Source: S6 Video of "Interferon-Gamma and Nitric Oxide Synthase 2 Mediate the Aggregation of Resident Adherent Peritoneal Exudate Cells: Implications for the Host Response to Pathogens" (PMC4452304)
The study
The authors culture resident adherent peritoneal exudate cells (APECs, about 80% macrophages, with a minor B220-positive population) from C57BL/6 and Nos2-/- mice. They test how interferon-gamma, nitric oxide made by Nos2, and the Actin and Tubulin cytoskeleton affect cell shape, motility and cell-cell contact.

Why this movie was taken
It belongs to a set of live recordings comparing untreated cells with cells given interferon-gamma or a cytoskeletal drug. Here wild-type C57BL/6 APECs are treated with Colcemid (1 µg/ml), a microtubule depolymerizing agent; no interferon-gamma is mentioned for this movie. Single panel, transmitted light in greyscale, no fluorescent marker. Imaged at 40X on an inverted live-imaging microscope at 37°C and 5% CO2. The caption states 6-12 h after treatment, one image every 5 min, played at 9 frames per second; the file contains repeated frames and no clock is printed, so the exact time of each frame is uncertain. Scale bar 25 µm, bottom right.

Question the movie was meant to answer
What do the shape and movement of individual APECs look like over time in the presence of Colcemid?

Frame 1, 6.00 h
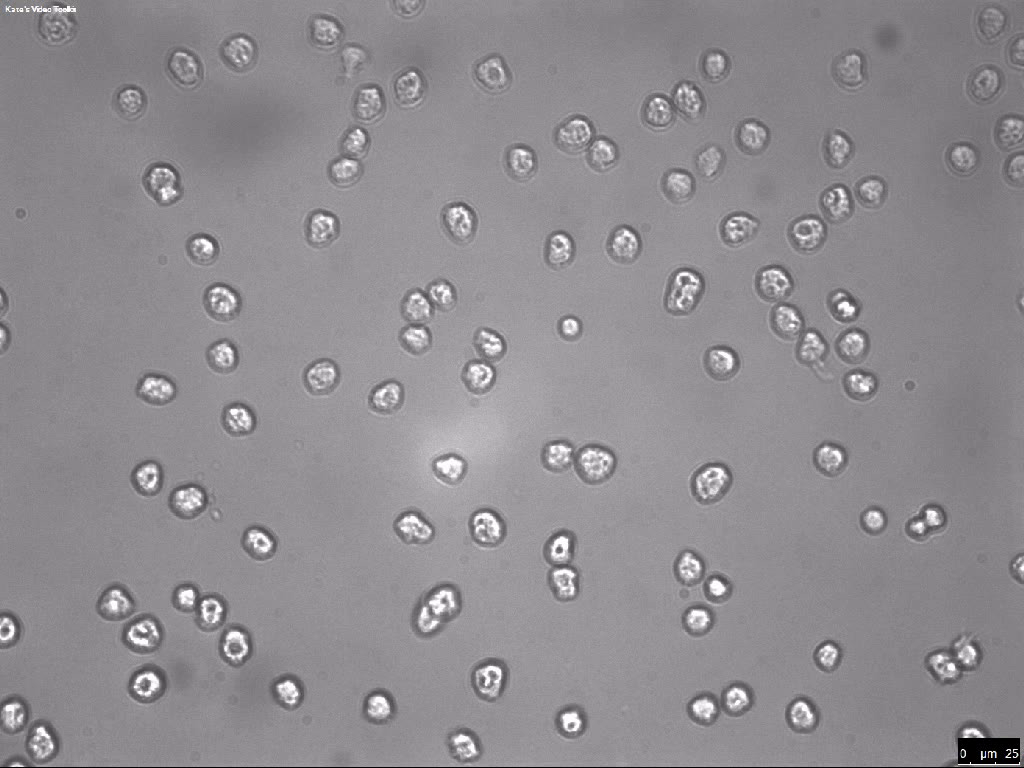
These are resident mouse peritoneal cells, mostly macrophages, that have settled on the culture surface, with a minority of B220-positive cells; the few smaller, compact bodies may belong to that minority, but without a label this is a guess. A macrophage normally spreads and crawls by polymerizing Actin at its edge, gripping the substrate and contracting its rear. Microtubules radiating through the cytoplasm carry vesicles, help stabilize a long axis and restrain contractility. Colcemid binds tubulin dimers and blocks their assembly, so dynamic microtubules are lost while Actin is not directly targeted. In other cells, this loss releases GEF-H1, which activates RhoA and raises cortical tension. The movie therefore asks what shape and movement Actin can sustain alone.

At about six hours in the drug, nearly all cells are compact, round to oval and unpolarized, with smooth outlines and refractile, granular interiors. That fits a contracted cortex with little spreading, although freshly settled or poorly adherent cells could look similar, and this movie has no untreated control. A few cells still carry a thin process or ragged membrane, so protrusion is not wholly abolished. Many cells sit alone; others touch in pairs or short chains without visibly flattening together. Motility cannot be judged from one frame.

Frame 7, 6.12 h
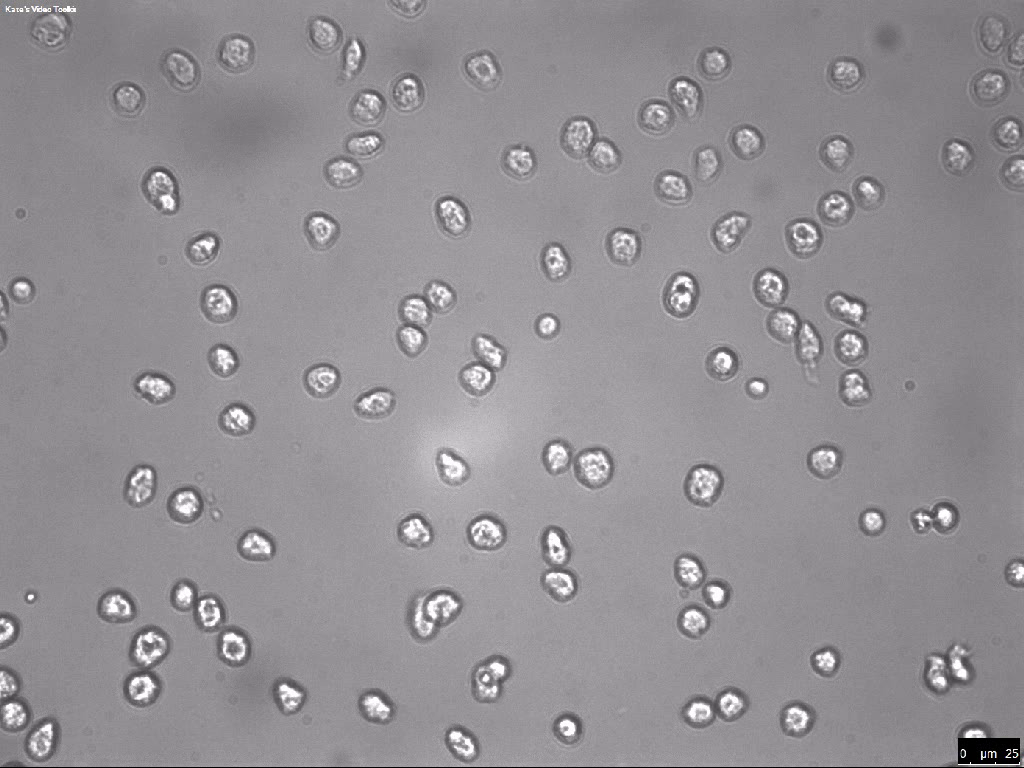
The cells are compact but not immobile: their cortex keeps deforming without dynamic microtubules. Over this interval many macrophages switch from round to oval, pear-shaped or angular, while their centres shift only a fraction of a cell diameter. Neighbours deform along different axes, so neither stage drift nor a shared cue explains it. Probably Actin assembly and myosin contraction rise and fall locally around each cortex, with no stable axis to turn the force into sustained travel, but one interval cannot test persistence.

Protrusion also remains possible. One fan-shaped cell narrows to a spindle, and the tailed cell lengthens along its process. In one overlapping pair, an elongated cell now curves around its rounder neighbour, and two other macrophages come into contact; neither shows lasting adhesion yet. The small, smooth bodies newly in view may be loosely attached. One small round cell shifts about 10 µm, its own diameter, while its larger neighbours do not move with it, so crawling is at least as likely as being carried by fluid.

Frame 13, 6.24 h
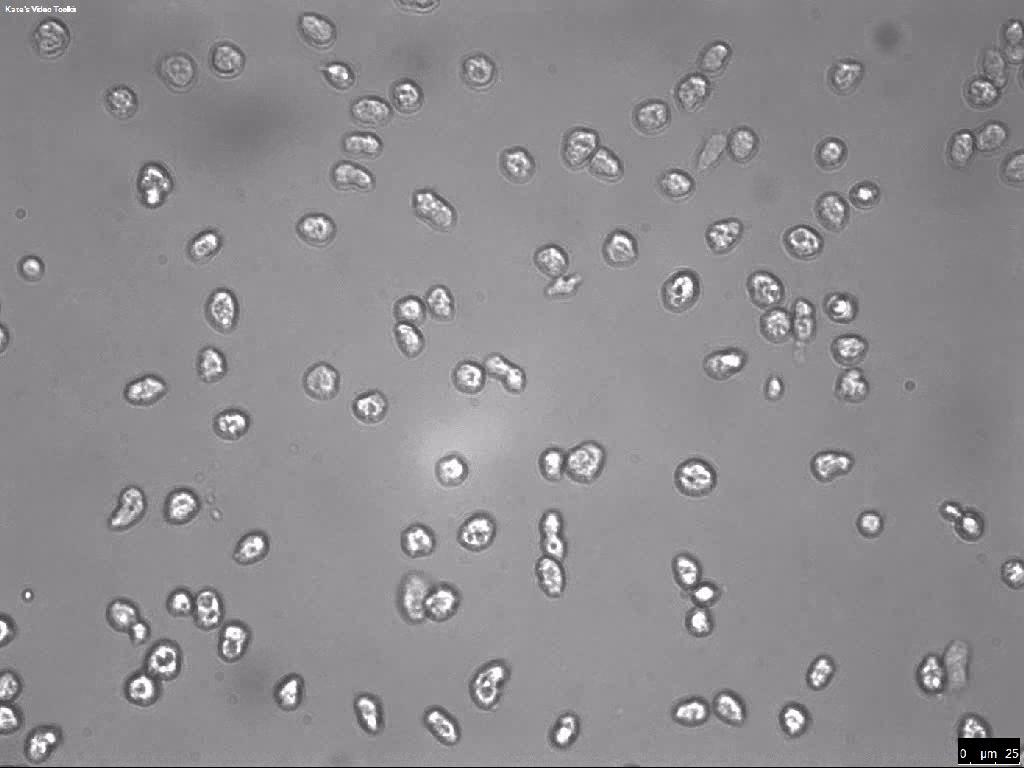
Without dynamic microtubules, the cortex keeps contracting locally, and some cells squeeze into a waist. Several macrophages that were oval become dumbbell-shaped or comma-shaped, while other cells round up again. In microtubule-depolymerized cells elsewhere, high RhoA-myosin tension drives similar shifting constrictions; that is probably what happens here. Cytokinesis is an unlikely explanation, since Colcemid blocks spindle assembly, but a small lobe beside one cell could be either a pinched-off bulge or a second cell emerging from beneath it.

Actin-driven spreading also persists: the ragged cell in one pair flattens into a broad, less refractile sheet. In the overlapping pair, the elongated cell first lies under or around its neighbour, then sits flattened beside it, so its earlier curving was overlap rather than engulfment.

Processes are short-lived: the tailed cell shortens and the earlier spindle rounds up, keeping only a small point. Most cells still shift less than a diameter, consistent with unstable polarity.

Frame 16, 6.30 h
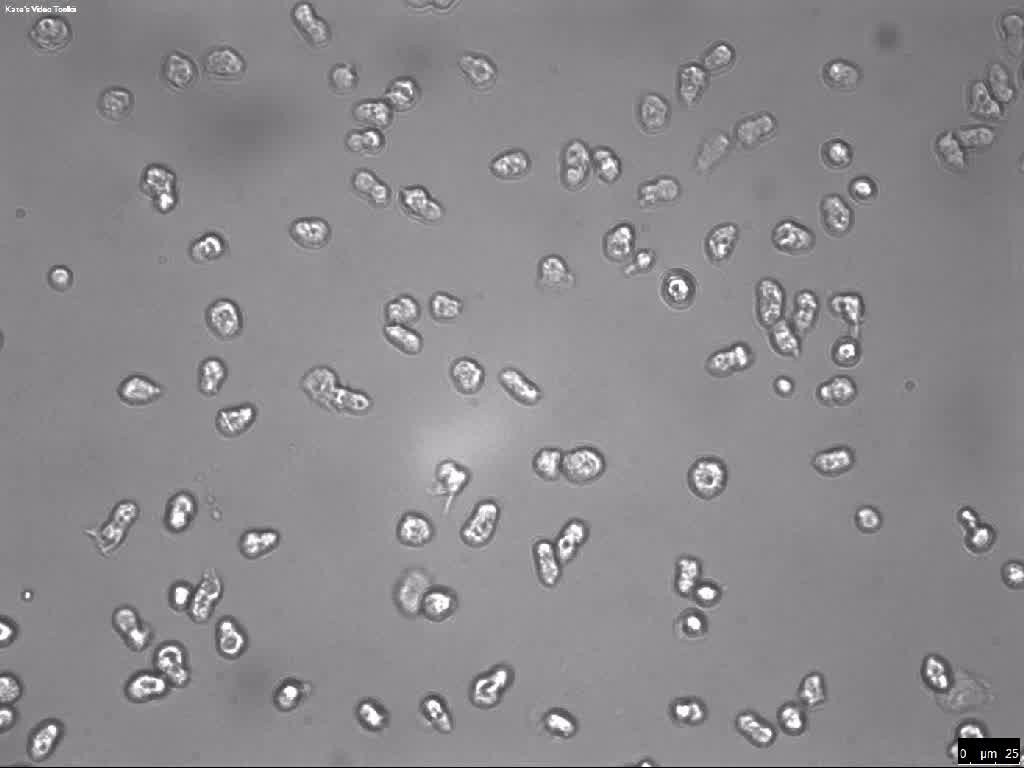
Contractility and protrusion now alternate within single macrophages. The dumbbell-shaped cell beside a round neighbour straightens into a smooth rod, so its waist was a reversible constriction, further weakening cytokinesis as an explanation, while other oval cells become newly bilobed. Probably myosin-rich cortical zones form, relax and re-form elsewhere, with no microtubule array to fix an axis.

Protrusion also becomes more obvious. A round, smooth cell puts out a thin tail, the comma-shaped cell grows a forked, ragged end, and the ragged cell in the lower pair spreads into a still thinner sheet. These extensions show that Actin can build membrane processes under Colcemid, although a tail could also be a retraction fibre left by the shrinking body. They remain unstable: another cell loses its pointed tip and rounds up.

Two previously separate macrophages now touch, and a third sends a process toward the cell below it. Contact is therefore still possible, but whether it lasts is unknown.

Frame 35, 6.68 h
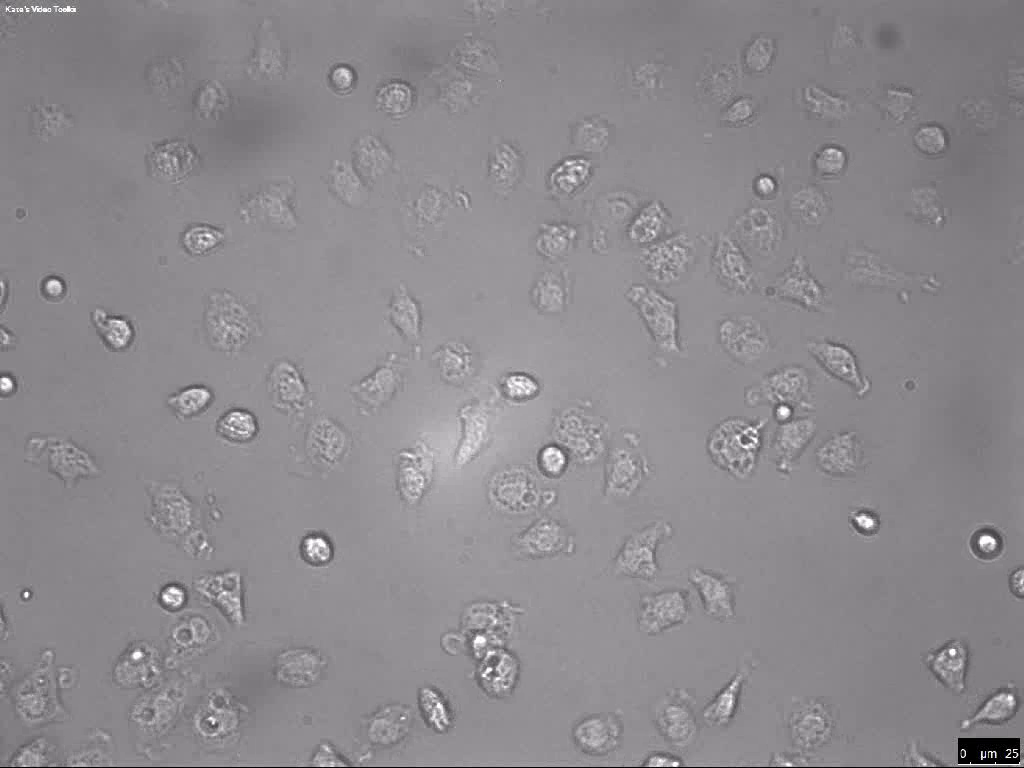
The macrophages switch from compact bodies to widely spread cells, so Colcemid does not prevent adhesion and Actin-driven flattening. A few flatten first, and many of the rest follow over about ten minutes. They become thin, faint sheets with ruffled edges and angular corners or short tails, while neighbouring compact cells stay bright and sharply outlined, which argues against a focus change. Probably branched Actin at the margin and new substrate adhesions now outweigh cortical contraction. The trigger is unknown; late settling, changing drug action or a disturbance of the culture are all possible.

This weakens my earlier reading that high cortical tension from microtubule loss kept the cells compact; incomplete attachment may explain much of it.

Once spread, the cells keep remodelling their edges but travel little, and few hold a long axis. Clear round compartments appear in some, possibly macropinosomes, though some could be nuclei revealed by flattening. The small cells that stay round may be B220-positive cells or unattached macrophages.

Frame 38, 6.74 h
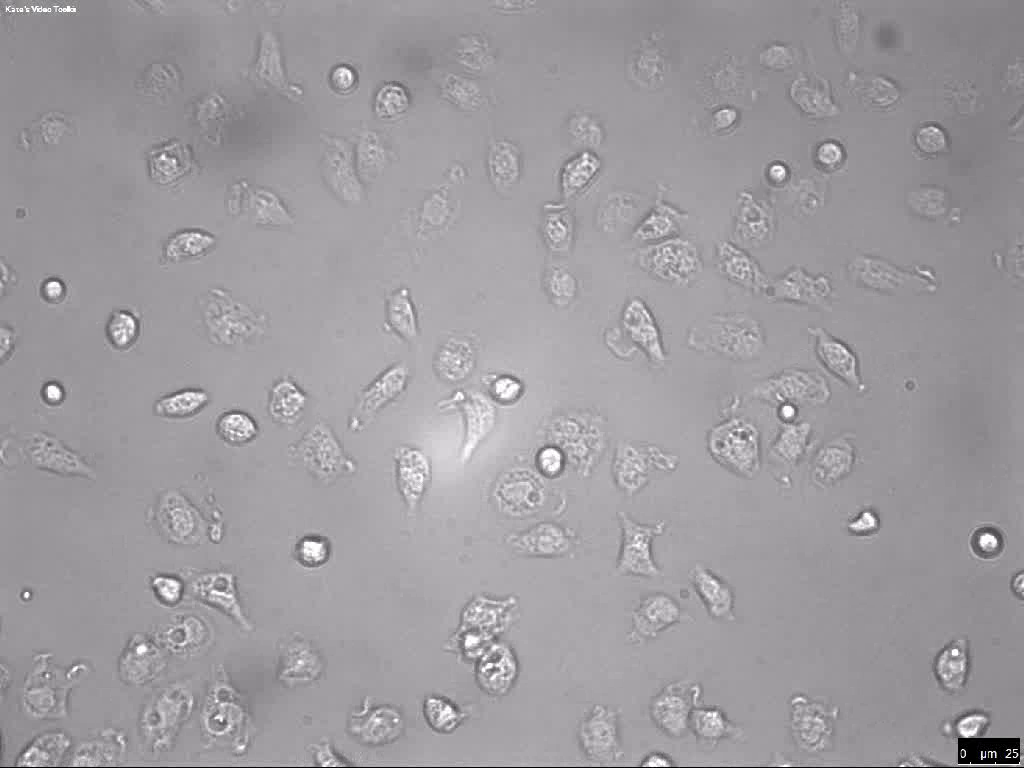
The macrophages stay attached and flattened, but contraction and protrusion now recast the spread cells into new shapes. A ragged, flat cell in the centre becomes a smooth spindle with a knob at its tip, while another, in the lower centre, draws into a four-cornered shape with concave sides. In other adherent cells, such concave edges reflect actomyosin tension between discrete adhesions; that is probably what happens here. Elongation therefore does not require dynamic microtubules, though these axes may not last: a tailed cell near the scale bar loses its process and becomes compact, and the triangular cell above it turns oval.

Actin still drives local protrusion: the curved central cell raises a bright fold at its broad end, and a nearby elongated cell puts out a curled lobe from its flank. Beside one central spread cell, a small ring gives way to a thin crescent, which fits a changing membrane ruffle better than a nucleus. Most cells again shift less than a cell length, so remodelling still exceeds travel.

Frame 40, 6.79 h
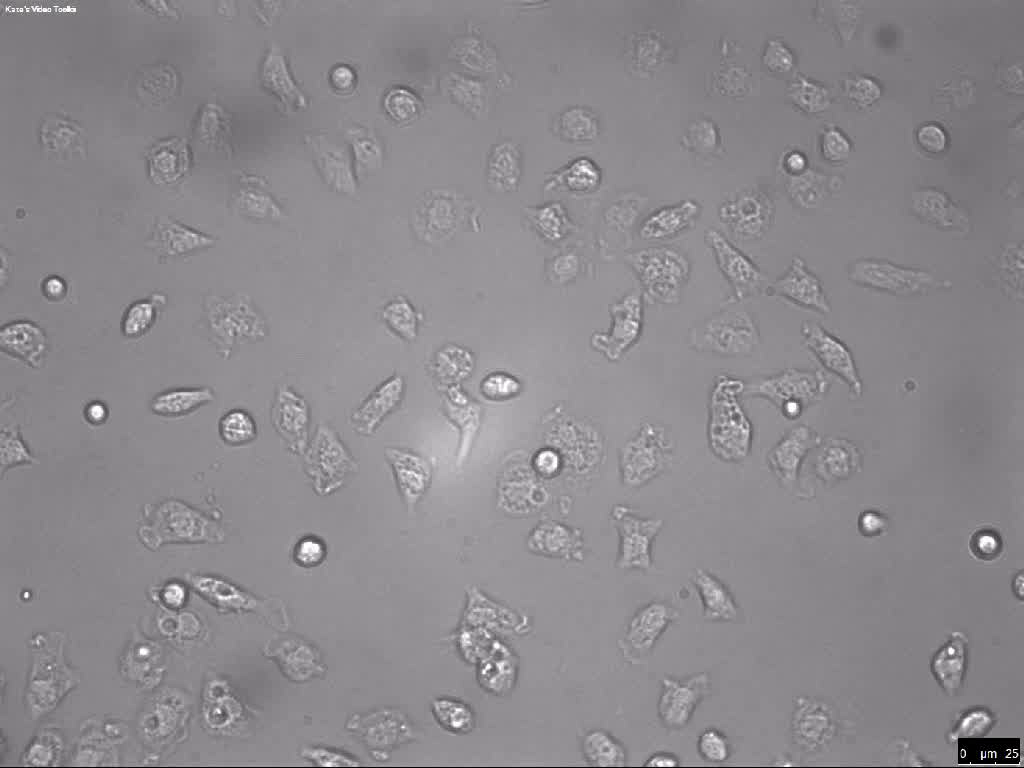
Single macrophages now redirect their axes by retracting one end while extending another, so Actin can reset polarity without dynamic microtubules. The cell with the curled flank lobe loses its opposite pointed tip and bends toward the lobed side, which becomes its broad, ragged end. Probably Actin assembly there wins as myosin retracts the old tip.

The curved central cell keeps its tail tip almost in place while its body narrows and its bright fold now lies against the round neighbour above. That fits a rear adhesion holding while the front reaches forward; overlap could look the same as contact. The four-cornered cell keeps its concave sides, suggesting adhesions that outlast one interval.

Spreading continues elsewhere: a compact oval cell in the upper left becomes a thin triangle. The round compartment in one central spread cell persists, fitting a vacuole or macropinosome better than a transient ruffle. Most macrophages still reshape more than they travel. One small round cell moves about 19 µm, nearly two of its diameters, while another small round cell nearby stays still; that fits crawling of its own better than drift, although no protrusion is resolved.

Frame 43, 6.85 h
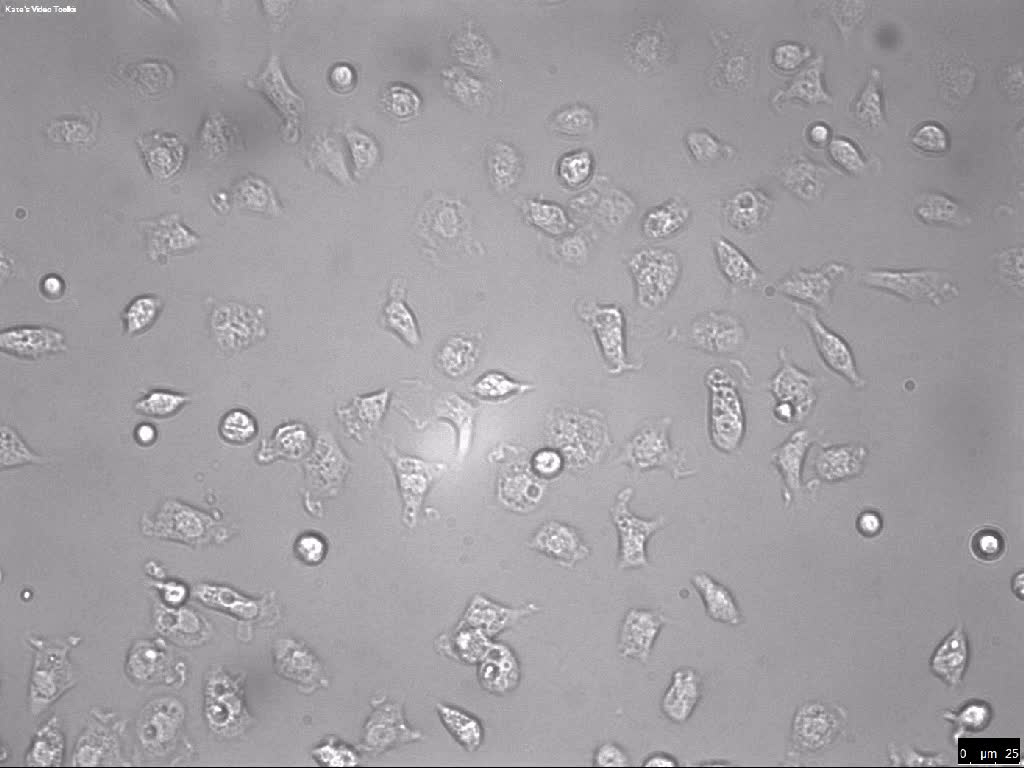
Actin can build a very broad, thin lamella under Colcemid. The central tailed cell replaces its compact bright fold with a curved sheet that sweeps out to one side, while its tail stays nearly in place. Probably branched Actin assembly pushes the margin outward against that persistent rear adhesion. The round neighbour is now clear of it, so their apparent contact was brief or only overlap.

Polarity still reverses easily. The cell that bent toward its curled lobe now narrows at that end, leaving a thin side process, and spreads a faint sheet at the opposite end. Losing microtubules probably makes such switches easier, but without an untreated control this movie cannot show that.

Elsewhere, a compact oval cell grows a pointed tail, another elongates behind a thin flat end, and a tailed cell rounds up. The four-cornered cell keeps its concave sides but lengthens one arm, supporting continued tension between adhesions. Most macrophages still remodel nearly in place.

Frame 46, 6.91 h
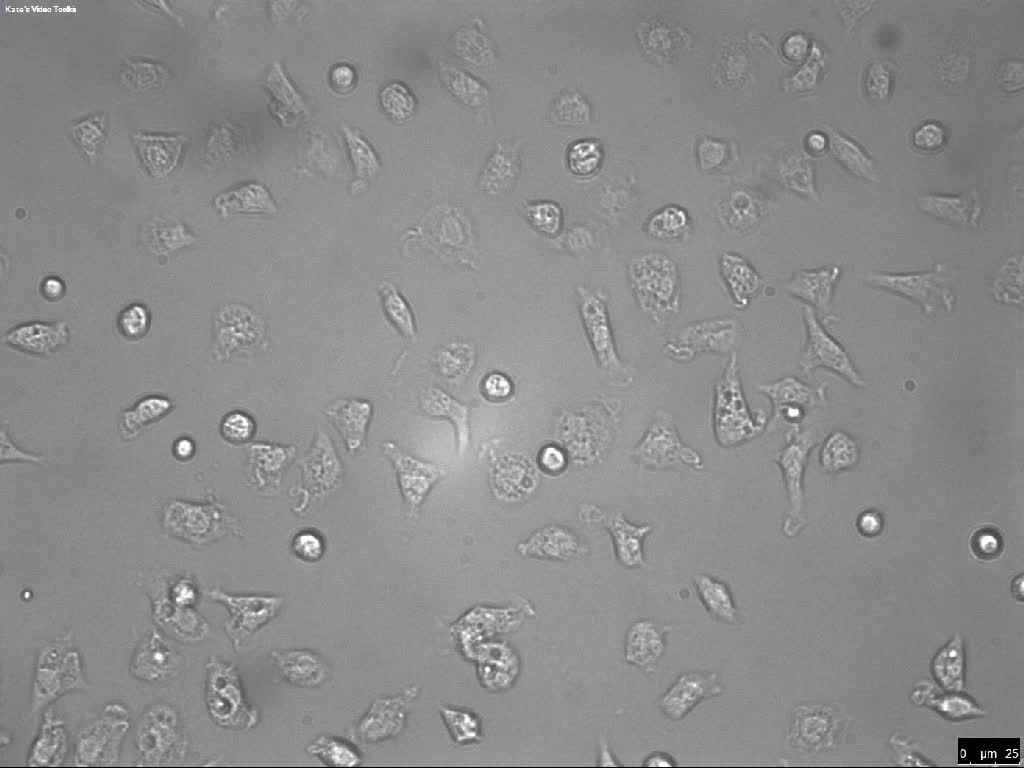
The macrophages keep building and withdrawing protrusions within one interval, so Actin can make a lamella without dynamic microtubules but often does not sustain it. The central tailed cell loses its broad sheet and gathers into a compact lobe, while its tail stays nearly in place. Probably the new margin adhered weakly and myosin contraction pulled it back, while the rear adhesion held.

Just above it, a pointed macrophage withdraws its process and becomes a bright sphere. Some refractile round cells are therefore temporarily rounded macrophages, so roundness alone is weaker evidence for B220-positive cells than I suggested.

Other cells polarize: one to the upper right stretches into a long spindle, the smooth oval cell draws out a tapered arm, and another lengthens a tail as its neighbour rounds up and separates. The four-cornered cell's long arm now ends in a thin, ragged pad, which fits renewed Actin assembly at its tip. Near the scale bar, a rounded cell respreads against its neighbour; whether that contact lasts is unknown.

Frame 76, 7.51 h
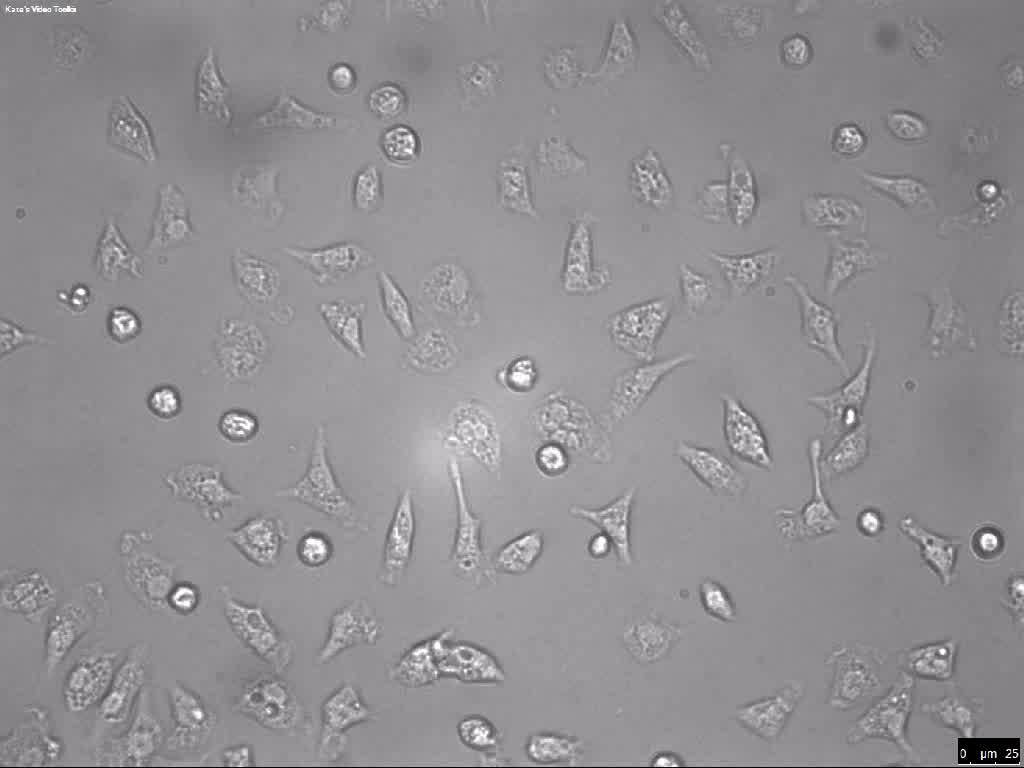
Colcemid-treated macrophages can also translocate. The central tailed cell opens into a broad sheet, gives up its old tail, and advances toward the side where that tail had been, carrying its body about 60 µm with a long new tail behind it. Probably Actin builds a new front while an adhesion at the new rear holds, because the tail's tip stays almost still as the tail lengthens. Remodelling in place is therefore not the only behaviour, and some shapes also last: the cell below it becomes a spindle and a neighbour holds a three-pointed form for tens of minutes, so Actin can sustain an axis longer than I suggested.

A small bright cell covers about 170 µm in one general direction, turning pear-shaped and elongated before reaching a triangular macrophage, while nearby round cells hardly shift. That fits amoeboid crawling and not flow; it may be a B220-positive lymphocyte.

The lower central pair stays together throughout, although touching need not mean junctional adhesion.

